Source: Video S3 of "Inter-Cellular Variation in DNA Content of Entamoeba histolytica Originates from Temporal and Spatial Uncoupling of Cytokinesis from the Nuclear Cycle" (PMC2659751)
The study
The authors examine the nuclear cycle, microtubule structures and cell division in cultured trophozoites of the protist parasite E. histolytica (strain HM-1:IMSS), using stained fixed cells, cell sorting and real-time microscopy of living cells.

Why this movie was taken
It is one of a set of real-time recordings of cell division. Trophozoites stuck to a plastic culture dish were given fresh growth medium, which induces more division events, and filmed at 37°C under 5% CO2. Events were recorded after cytoplasmic constriction had begun; the paper calls the thin connection between the two parts of a dividing cell the cytoplasmic bridge. Single panel, 20× phase contrast, grey scale; no fluorescent marker, so nuclei are not labelled. The methods state 1 s intervals, but the printed clock runs from 0 to about 6 min 37 s over 217 frames, averaging about 1.8 s per frame. Scale bar 20 µm.

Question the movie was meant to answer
Once a trophozoite has begun to constrict, what happens to the two parts and to the connection between them over the following minutes?

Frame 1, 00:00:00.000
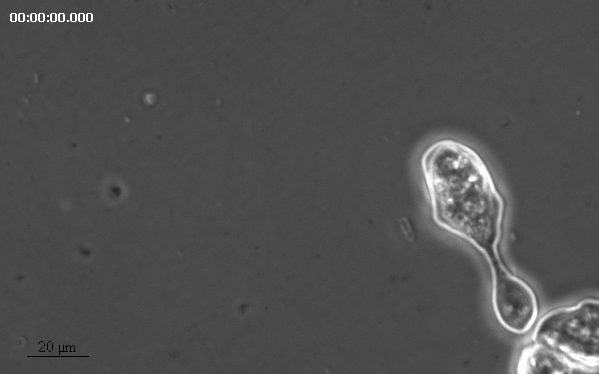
The subject is an *Entamoeba histolytica* trophozoite, an amoeba that crawls on a force-generating actin-myosin cortex and is packed with vacuoles. Other work shows its spindle microtubules lie inside an intact nucleus, with no interphase cytoplasmic microtubule network, so division of the cell body is thought to rely on cortical contraction and on the two halves crawling apart on the substrate. In other recordings, severing the bridge can be slow or fail, and a neighbouring amoeba sometimes helps break it. Fresh medium has promoted division here, and the movie asks whether the two parts separate, stay joined or merge again.

Constriction is already advanced: a bridge a few micrometres wide still joins two very unequal parts. The larger, roughly 35 µm long, is crowded with granules and vacuoles; the smaller, about 20 µm long, holds fewer of them, so cytoplasm is unevenly shared. Both taper into the bridge, which suggests tension along it, although one frame cannot show pulling. The larger part faces open plastic, while the smaller lies close to neighbouring trophozoites, with no sign yet that they act on the bridge. Nuclei are unlabelled, so whether each part has received one is unknown.

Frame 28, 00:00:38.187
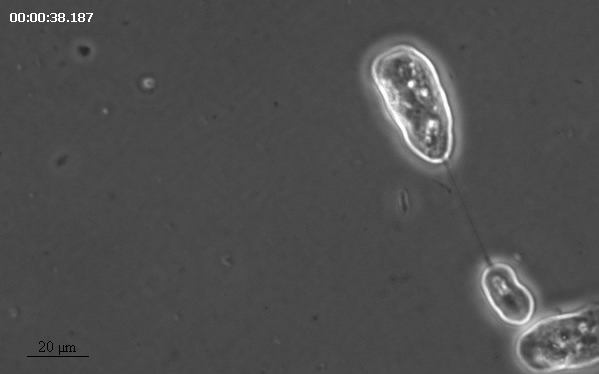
The larger part is crawling away and drawing the bridge out into a thread, while the smaller part stays nearly in place. Its leading end, pushing out blunt lobes, advances about 35 µm in 38 s, so most of the separation comes from one motile half. Lobes like these in *E. histolytica* are usually driven by cortical actomyosin contraction and cytoplasmic pressure.

The bridge lengthens gradually until about 25 s, then collapses by 31 s from a neck to a fine thread, now some 35 µm long and apparently unbroken. Cytoplasm probably drained from the neck into both bodies, which lose their long tapers as their ends round up. The straight thread supports the earlier suggestion of tension; traction plus surface tension could explain the abrupt thinning, though local cortical contraction may contribute. The smaller part rounds, then lengthens with a shallow waist, so its cortex remains active. A neighbour lies close to it but is not touching the bridge.

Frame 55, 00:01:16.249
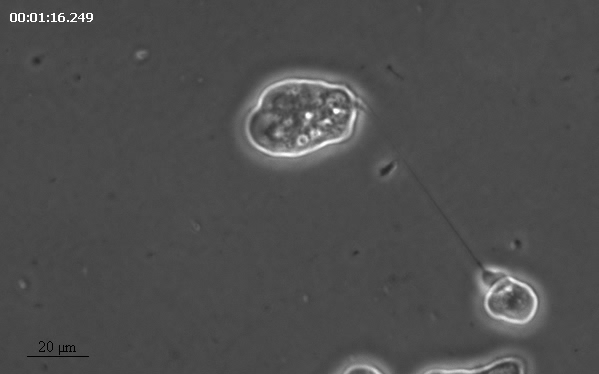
The daughters remain tethered while the larger one keeps crawling. From about 50 s it pushes a new lobe out to one side and turns, with the thread still rooted at what becomes its rear. The thread stretches from about 35 to 70 µm by 1:04, then changes little in length as the larger part swings around. The smaller part barely moves, so it probably serves as an anchor.

The thread stays straight and the smaller part's end repeatedly draws into a cone, supporting tension. At 50–56 s that end instead swells into a knob pinched off by a neck, then becomes a cone again. Pressure-driven cytoplasm may be entering the thread's base while the cortex contracts behind it, although pulling could also deform this end.

Near the larger part the thread is now very faint, so it may be thinning or out of focus; no recoil or slack shows that it has broken. The neighbouring amoeba has moved away without touching it, so so far there is no outside help.

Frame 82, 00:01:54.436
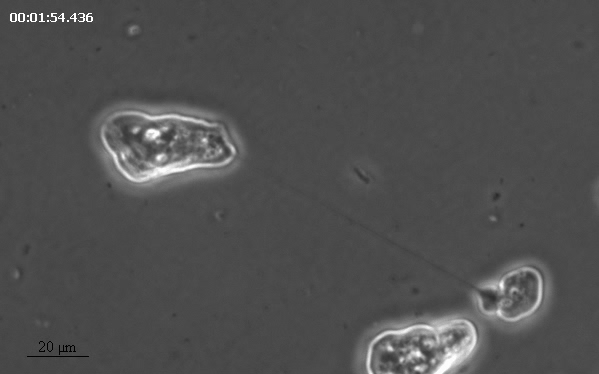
The daughters stay tethered as the larger one keeps crawling, now more directly away, so its locomotion goes into stretching the thread. Its front advances about 45 µm in 38 s and the thread lengthens from about 67 to 90 µm, mostly before 1:47. At 1:47 the thread can be followed into the larger part's rear, so the earlier faintness there was probably a focus effect, not a break. That rear is drawn to a point, blunts at 1:47, then tapers again, as expected where cortical contraction and thread tension act together. The thread is faint there once more, but still straight.

The smaller part still holds as an anchor. Its end again alternates between knob and cone, making local cortical contraction or pressure-driven flow more plausible than steady pulling alone.

An amoeba has approached since 1:22 and now extends a lobe to within about 10 µm of the thread's base, without touching. It could be attracted, as reported for helper amoebae in *E. invadens*, or just wandering past.

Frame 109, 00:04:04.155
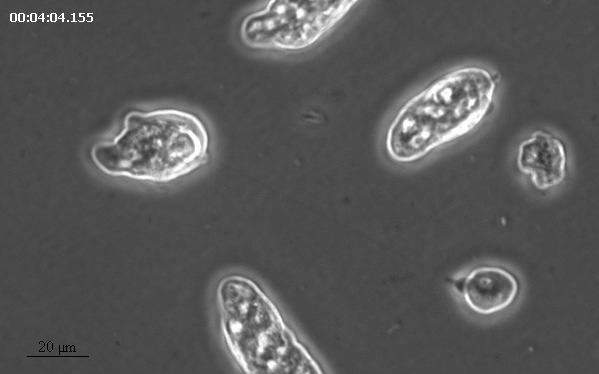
The daughters are still joined more than two minutes later, but the larger one has stopped stretching the bridge. The recording jumps from 1:57 to 3:29, so what the approaching amoeba did went unrecorded, but it did not sever the bridge: a faint straight thread spans the gap when recording resumes and, apart from brief fading, still does at 4:04. It is much fainter than at 1:54, so it has probably thinned further. The daughters remain about 90 µm apart.

From 3:38 to 3:58 the larger part draws its outward lobe back by about 15 µm and shortens, its thread-facing end nearly fixed, then pushes out a small lobe again. It has probably lost polarity or grip; the tether may limit it, but amoebae also pause spontaneously. The smaller part stays put and becomes rounder, and by 4:04 a dark cone and stub again mark the thread's base, as expected if the thread still pulls there.

Two large amoebae now flank the thread, each roughly 20–30 µm away. One has turned toward the gap, but neither touches the thread, so recruitment is unproven.

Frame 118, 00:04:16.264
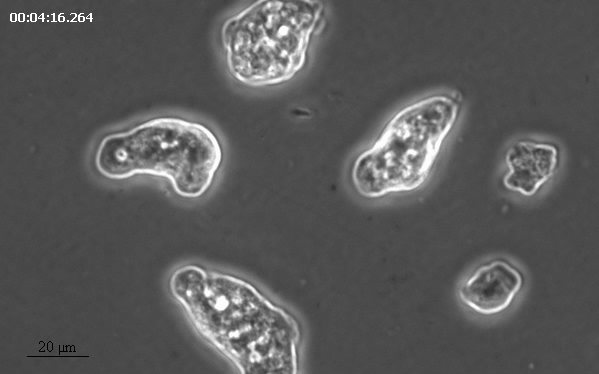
The larger daughter reverses polarity while the tether still joins it to its sister. From 4:06 it pushes a lobe from its thread-facing end, the former rear, and by 4:12 that end has advanced about 8 µm toward the smaller daughter. It then bends into an arc with the lobe pointing sideways. A new weak spot in the cortex, with cytoplasm driven into it, would explain so quick a switch.

The thread remains a faint straight line across the gap at 4:16, weakest near the smaller daughter. It does not visibly sag or curl as the larger daughter advances, so it probably shortens, as an elastic or contractile strand would, or is rooted behind the advancing lobe. The smaller daughter keeps its cone and stub until 4:08. At 4:09–4:12 the stub shortens to a dark knob while a lobe bulges from the far side, and by 4:16 the thread's base has been absorbed into the outline. Tension there has probably dropped, but the persisting thread argues against separation.

One flanking amoeba advances about 12–15 µm and comes within roughly 10 µm of the thread without touching it, so the cone's loss needs no helper.

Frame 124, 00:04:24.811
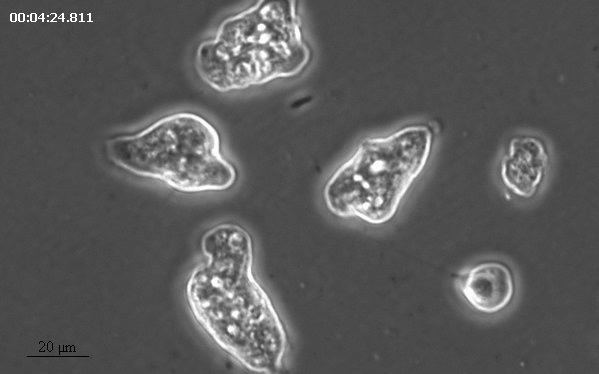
The smaller daughter re-forms its cone, and the thread is still attached there. A knob swells from its thread-facing side by 4:19, then narrows to a cone with a dark stub as the body rounds up, repeating the earlier knob-cone cycle. At 4:23–4:25 the straight thread runs directly out of this stub, so the cone probably marks renewed tension rather than a contracting remnant.

The larger daughter completes its reversal: its former front tapers into a tail and a new lobe pushes about 5 µm toward its sister. This should slacken the tether, yet no sag is seen, so the thread may be shortening.

Both flanking amoebae move in. The lower one inflates a clear bleb, which granules then fill, extending about 13 µm; probably its membrane lifts off the cortex and cytoplasm rushes in. It stays about 10 µm from the thread. The other, in the middle of the gap, brings its rim to the thread's line by about 4:22, and at 4:25 thread is visible on both sides of it. This is the position a helper would take, but the thread is not visibly cut.

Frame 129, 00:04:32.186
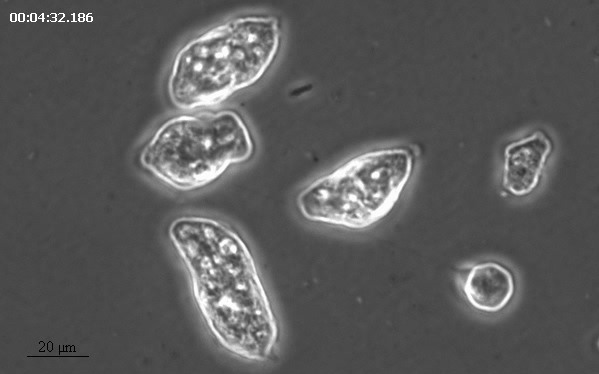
The larger daughter keeps crawling with its reversed polarity, but its front is unstable. From 4:27 to 4:29 the lobe aimed at its sister merges into the body as a new one bulges beside it, while its tail is hauled in by about 10 µm. Rear contraction probably drives cytoplasm into whichever patch of cortex is weakest, so the cell moves forward but barely narrows the gap between the daughters.

The smaller daughter stays put and rounds further; its cone flattens into the body while the dark stub persists. That fits lower tension, but not separation, because a faint thread still runs from the stub toward the middle amoeba.

That amoeba advances about 10 µm and now lies across the thread. Faint thread is visible on its far side, toward the larger daughter, until about 4:30, so its crossing does not cut the tether at once; whether it passes over or under the thread cannot be told. The lower amoeba's bleb becomes a front that turns away, weakening the case for its recruitment. A third amoeba comes nearly into contact with the larger daughter's flank, perhaps by chance, and away from the bridge.

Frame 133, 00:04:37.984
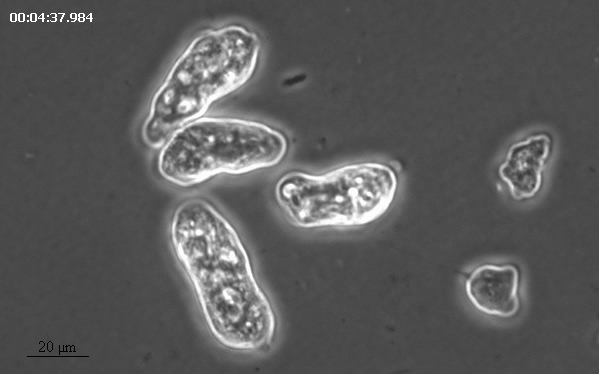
The larger daughter turns its unstable sideways lobe into one stable front and crawls toward its sister. The lobe bends over, broadens and by 4:36 merges with the body, probably because cytoplasm keeps streaming into one patch of weakened cortex while the rear contracts. The front gains about 11 µm as the rear comes in about 6 µm, narrowing the gap between the daughters to roughly 70 µm.

The thread still runs straight and faint from the smaller daughter to the edge of the middle amoeba, which advances about 7 µm and lies across its path. Beyond that amoeba the thread is hidden, but its line extends to the larger daughter's flank and rear rather than its front. A root there, or shortening of the thread, could explain why the front's advance does not slacken it; the amoeba could also be holding the visible segment.

The smaller daughter swells a clear, granule-free bulge beside its stub from 4:33 to 4:36, then resorbs it as the far side pushes out into corners. This resembles its earlier knob cycles, now with its sister approaching, so its own cortical pressure is the likelier cause. The third amoeba slides along the larger daughter's rear flank, away from the bridge.

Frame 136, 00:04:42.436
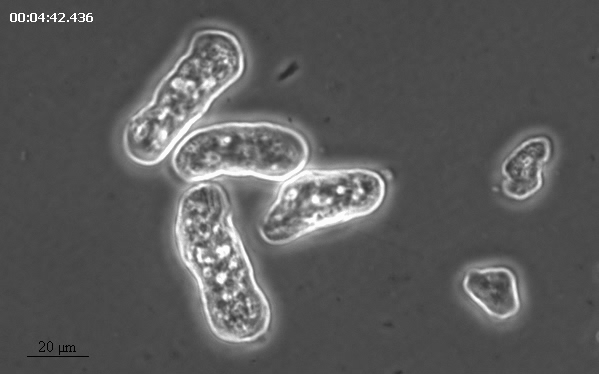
The larger daughter keeps its new polarity and runs into the middle amoeba. Its front gains about 7 µm while its rear follows by about 4 µm, and by 4:41 its leading corner abuts the amoeba's flank, then rounds off. The gap between the daughters is now about 65 µm.

The middle amoeba pushes a new lobe of roughly 10 µm away from the larger daughter, while its old front flattens. This fork is already present at 4:39, before the cells meet, so contact did not trigger the turn. It still lies across the thread's line, yet the faint thread continues straight from its edge toward the smaller daughter, so no severing is visible on that side.

The smaller daughter's dark stub swells at 4:39, then disappears by 4:41 as a smooth corner of the body fills that spot. Cytoplasm has probably flowed into the thread's base at low tension; with the thread still visible just beyond, this is not separation.

The lower amoeba also closes nearly onto the larger daughter and the third slides past its rear, so crowding may explain these encounters.

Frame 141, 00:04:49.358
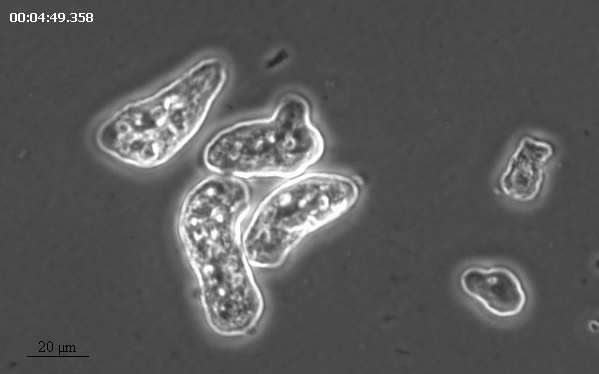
The larger daughter slides past the middle amoeba, then redirects its motility away from its sister. Its front slips about 7 µm along that amoeba's flank by 4:45. A bulge then opens on its free side at 4:46 and becomes a lobe about 9 µm long by 4:49, with granules following in, while its rear comes in about 10 µm. Rear contraction probably pushes cytoplasm through a newly weakened patch of cortex. The crowded flank may favour the free side, but this cell has switched fronts without contact before. The gap stays near 65 µm.

The middle amoeba turns its side lobe into its front and presses into the lower amoeba, while its rear withdraws about 9 µm. As it withdraws it exposes more of the thread, still straight and unbroken as far as it can be followed. Crossing the bridge for more than 20 s has not visibly severed it, which weakens the helper idea.

The smaller daughter rounds, then at 4:48 pushes out a blunt lobe on its sister-facing side. It shows no cone or stub although the thread still reaches it, so tension there is probably low and its own cortical pressure the likelier driver.

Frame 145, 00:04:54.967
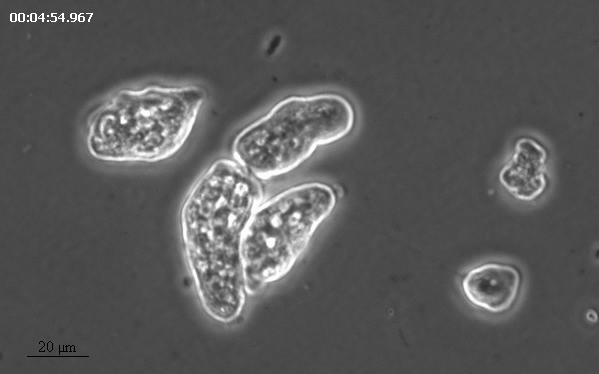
The larger daughter abandons the lobe it had aimed away from its sister and turns its front again. That lobe broadens by 4:50, then a clear bulge opens beside it at 4:52 and fills with granules to become a broad front by 4:55. The front gains about 9 µm, across rather than toward the sister, as the rear comes in about 10 µm, again fitting pressure-driven flow through a newly weakened patch of cortex. The gap stays near 65 µm.

The faint thread still leaves the smaller daughter as a straight line until about 4:54, then weakens sharply at 4:55. Its line has tilted since 4:49 and still extends to the larger daughter's rear, beyond the middle amoeba, as a continuous tether would if its far root were moving. The far part is hidden among the crowded cells, so this is not proof.

The smaller daughter resorbs its blunt lobe, briefly folds on its far side at 4:52 and rounds up in place. A tiny dark point marks the thread's base, with no drawn-out cone, so tension is probably low.

The middle amoeba crawls along the lower one's flank, its clear tip filling with granules as its rear withdraws about 9 µm, and has largely left the open space between the daughters.

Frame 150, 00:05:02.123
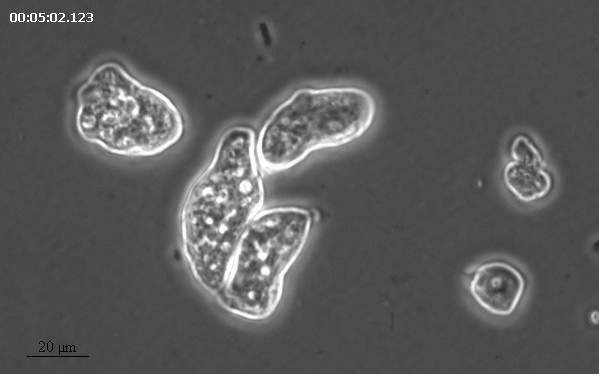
The thread is lost as the larger daughter crawls on, narrowing the gap between the daughters to about 60 µm. From 4:56 no line clearly stands out between them, although the space is open and nearby fixed specks stay equally sharp, so a focus change does not explain it. The tether has probably broken, perhaps where it lay hidden among the crowded cells, but no snap or recoil is captured and further thinning could also hide it.

The larger daughter's rear is drawn in by about 8 µm, pulling it clear of the lower amoeba. Its front stalls and squares off until 4:59, then surges about 6 µm. Rear shortening before front advance fits contraction raising pressure until the cortex yields at the tip.

The smaller daughter's stub becomes clear again at its sister-facing corner from 4:56. By 5:02 it is a short whisker left behind as the body edge retreats about 2 µm. It lies where the thread was rooted, so it is probably the bridge's residual base, perhaps stuck to the plastic. With no cone drawn out, tension looks low.

The lower amoeba pushes a clear-tipped lobe about 10 µm into the space the larger daughter vacated, while the middle one blebs, fills the bleb with granules and moves further off. Neither is seen cutting the thread.

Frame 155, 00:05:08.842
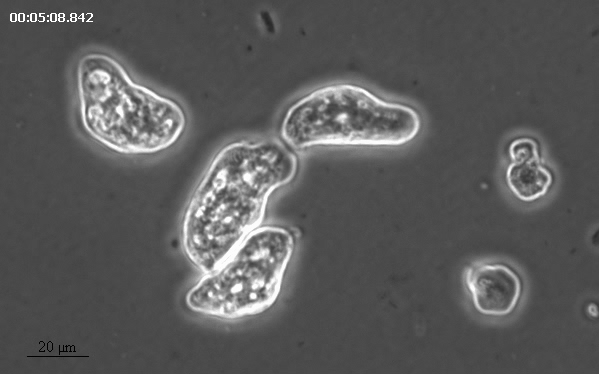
The larger daughter commits to its front and closes on its sister, narrowing the gap to about 50 µm. Its rear shortens steadily, by about 8 µm, while its tip hardly moves until 5:05. A clear bleb opens there at 5:06, and the front gains some 15 µm overall, again fitting contraction that raises pressure until the front gives way. No thread reappears in the open space between them.

The smaller daughter stays put, but a clear blister swells at its stub from 5:06 and then flattens into a crescent against the body. As its sister is approaching, cortical pressure explains this better than pulling. The middle amoeba, not seen dividing, trails a similar whisker from its retreating rear, so a stub alone does not prove a bridge remnant, although this one lies where the thread was last rooted.

The lower amoeba blebs toward the larger daughter's rear: a curved inner line, probably the old cortex, separates clear fluid from granules at 5:07, then granules flood in by 5:09. This meets the body, not a visible bridge. Breakage of the thread is plausible but was not seen.

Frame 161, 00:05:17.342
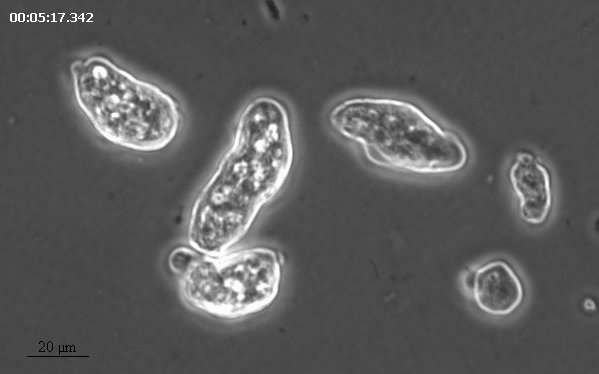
The larger daughter now aims its locomotion at its sister, narrowing the gap between them from about 50 to 35 µm. Its tip bends toward the smaller daughter by 5:13, while its rear is drawn in steadily by about 16 µm, nearly matching the front's advance. By 5:17 a thin clear bulge opens on its sister-facing flank outside a curved inner line, probably membrane lifted off the old cortex. Contraction still seems to be testing for weak patches. No thread is seen bending or bunching up ahead of it.

The smaller daughter stays put; its stub swells to a cone-like knob at 5:11, then shrinks to a small dark bump. With its sister approaching, this again favours its own cortical pressure over pulling.

The lower amoeba's new lobe briefly abuts the larger daughter's rear, then fills with granules and elongates past it without following. The middle one extrudes a clear round bleb about 8 µm wide. Neither acts on a visible bridge; separation remains unproven.

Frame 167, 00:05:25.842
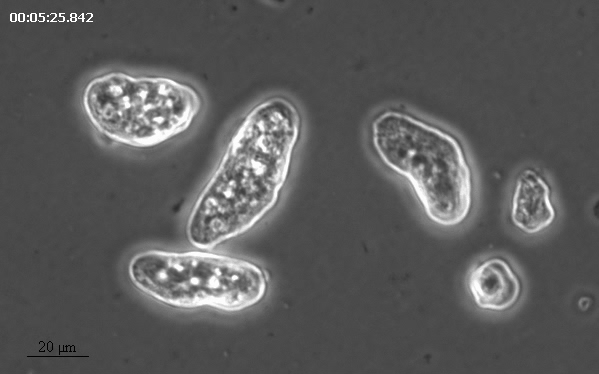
The larger daughter keeps crawling toward its sister, halving the gap between them to about 18 µm. The clear bulge on its flank fills with granules and merges into the body by 5:20, while the corner beside it becomes the leading lobe instead. The lobe advances about 17 µm, fastest from 5:18 to 5:22 and nearly stalled by 5:25; the rear is drawn in about 13 µm. Pressure probably opened two weak patches, and cytoplasmic flow then favoured one.

The smaller daughter stays put and rounds up. Its stub flattens into the outline by 5:25, leaving a curved inner contour that may be old cortex beneath a thin bleb, or a fold. The stub has vanished and returned before, so this does not show separation. No thread is seen to slacken or bunch as the gap closes, and proximity alone does not show a return to merge.

The middle amoeba fills its bleb with granules and stretches out farther away, so it still gives no sign of helping.

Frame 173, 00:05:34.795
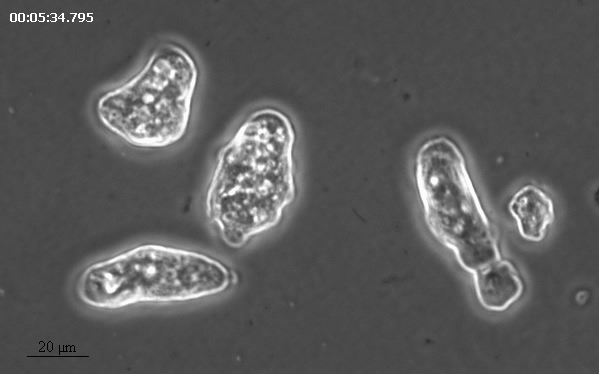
The larger daughter has crawled back into contact with its sister, closing the last 18 µm, so daughters that had been 90 µm apart now touch. It straightens as its rear comes in about 20 µm, nearly matching the front's advance. The front is within a few micrometres of the sister by 5:31, stalls until 5:33, then pushes out a narrow tip of about 4 µm that meets her by 5:35. That sudden final step fits contraction forcing cytoplasm through a weak patch of front cortex.

The smaller daughter loses its curved inner contour by 5:29 as it broadens, then becomes squarer where it is pressed. It barely moves, so the larger daughter's motility made the contact.

A distinct boundary still crosses the junction and no granules are seen passing, so this is apposition, not shown fusion. Reunion is now a real possibility, but a residual tether guiding the return is only a guess, since no thread is visible.

The other amoebae stay away from the junction, so none brought the daughters together.

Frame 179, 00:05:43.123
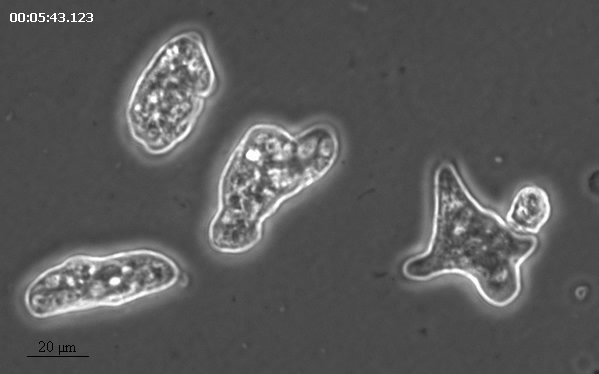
The daughters appear to reunite into one cell body, reversing the constriction. The boundary across their junction is lost by 5:36, and by 5:38 the narrow waist has broadened into one continuous, granule-filled outline. The smaller daughter survives only as a lobe of the joint body. Opening within about 1.5–3 s of visible contact would be easy if a bridge remnant still joined them, but no thread has been traceable for about 40 s, so fresh membrane fusion is an equally open possibility. Overlap is less likely, because no internal edge remains as they deform together.

The joint body pushes out lobes to both sides, and by 5:43 has four arms, the free side arm reaching about 12 µm. Pooled cytoplasm probably meets several weak cortical patches, with no dominant front yet.

Another arm reaches a small neighbouring amoeba, which rounds up from 5:39 but keeps a bright boundary, so touching alone does not merge cells here. Other amoebae bleb or crawl away from the junction, so the reunion needs no helper. Nuclear number remains unknown.

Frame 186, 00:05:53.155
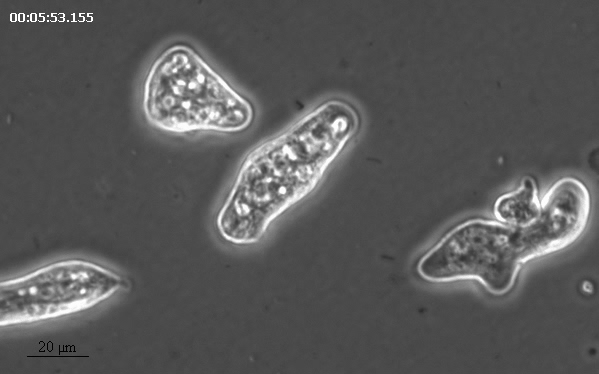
The reunited cell behaves as one body: it trades its four competing arms for a single front. The arm beside the small neighbour lengthens from 5:44 and curves around it, advancing roughly 20 µm by 5:53. The arm formed by the larger daughter's former rear collapses into the body between 5:45 and 5:50, while the two remaining arms shorten into a tapered rear and a stub. Contraction in the losing arms probably pushes their cytoplasm into the winning one. That lobe looks clear at first, then granular by 5:51. Its waist, about 12 µm wide, is better read as an ordinary constriction behind a lobe than as a new bridge.

The small neighbour becomes pear-shaped with a pointed tip and ends up cupped between lobe and body. Its outline remains mostly distinct, so neither fusion nor engulfment is shown; *E. histolytica* can ingest other cells, but steering around an obstacle would look similar.

The distant amoebae bleb and crawl independently. Shared, coordinated shape changes strengthen the case for reunion, though not how the junction opened or how many nuclei it contains.

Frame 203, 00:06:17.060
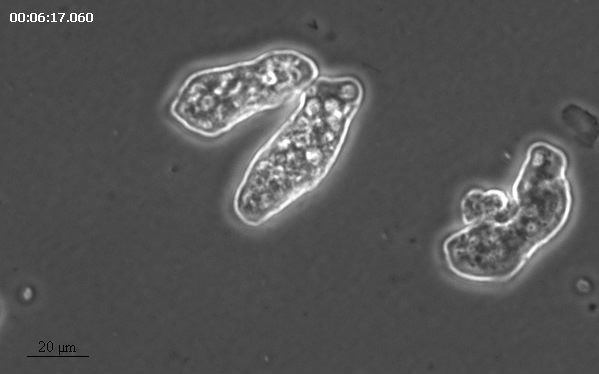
The reunited cell consolidates as a single amoeba, so the reversal of constriction holds for more than 30 s after the junction opened. Its sideways stub is drawn in by about 6:06 and its tapered rear blunts and comes in about 8 µm, while the waist behind the leading lobe fills out into a broad, granule-filled body. That supports reading the waist as an ordinary constriction rather than a new bridge. The front then pushes about 12 µm further, past the small neighbour; rear contraction is probably still driving cytoplasm forward.

The small neighbour loses its pointed tip by 5:57, is squeezed into the concave flank, and by 6:17 bulges back outward as a two-lobed body. Its bright outline persists where visible, so it has not been ingested, although its inner edge is too blurred to exclude attachment.

Two other amoebae meet from about 6:14 after one extends clear lobes that fill with granules. Their boundary still persists at 6:17, already as long as the sisters took to merge, but the contact is small and recent.

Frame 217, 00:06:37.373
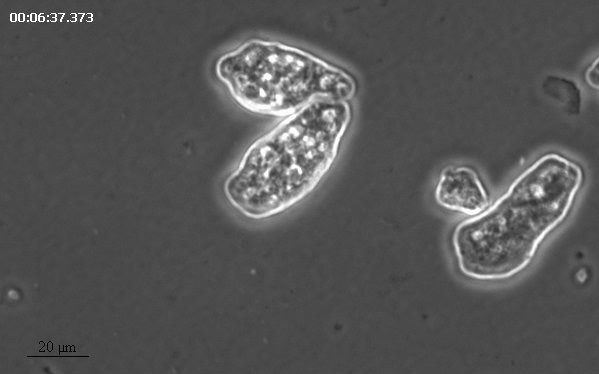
The reunited cell ends the recording as one straight amoeba, about 50 µm long, so the reversal of constriction has lasted about a minute. The concave flank and waist fill out steadily, and by 6:34 granular cytoplasm runs through the whole body with no internal boundary, confirming that the waist was not a new bridge. The front gains little now, so cytoplasm is probably being redistributed rather than driving a new advance.

The small neighbour moves about 9 µm outward, briefly becoming two-lobed by 6:34, and now shows nearly its whole outline. It still touches by a narrow tip, perhaps adhering, but it was neither ingested nor absorbed.

The other two amoebae press together for 20 s, one sliding about 12 µm across the other's end, yet their boundary persists, whereas the sisters merged within seconds. Something specific to the sisters is likely: an unseen bridge remnant, a membrane site left by the bridge, or recognition; the movie cannot choose. In other *E. histolytica* cultures multinucleate cells are attributed to division failure and time-lapse showed no cell fusion (PMC6079502). If both parts here had received nuclei, this failed division would leave a multinucleate cell, but nuclei are unlabelled.

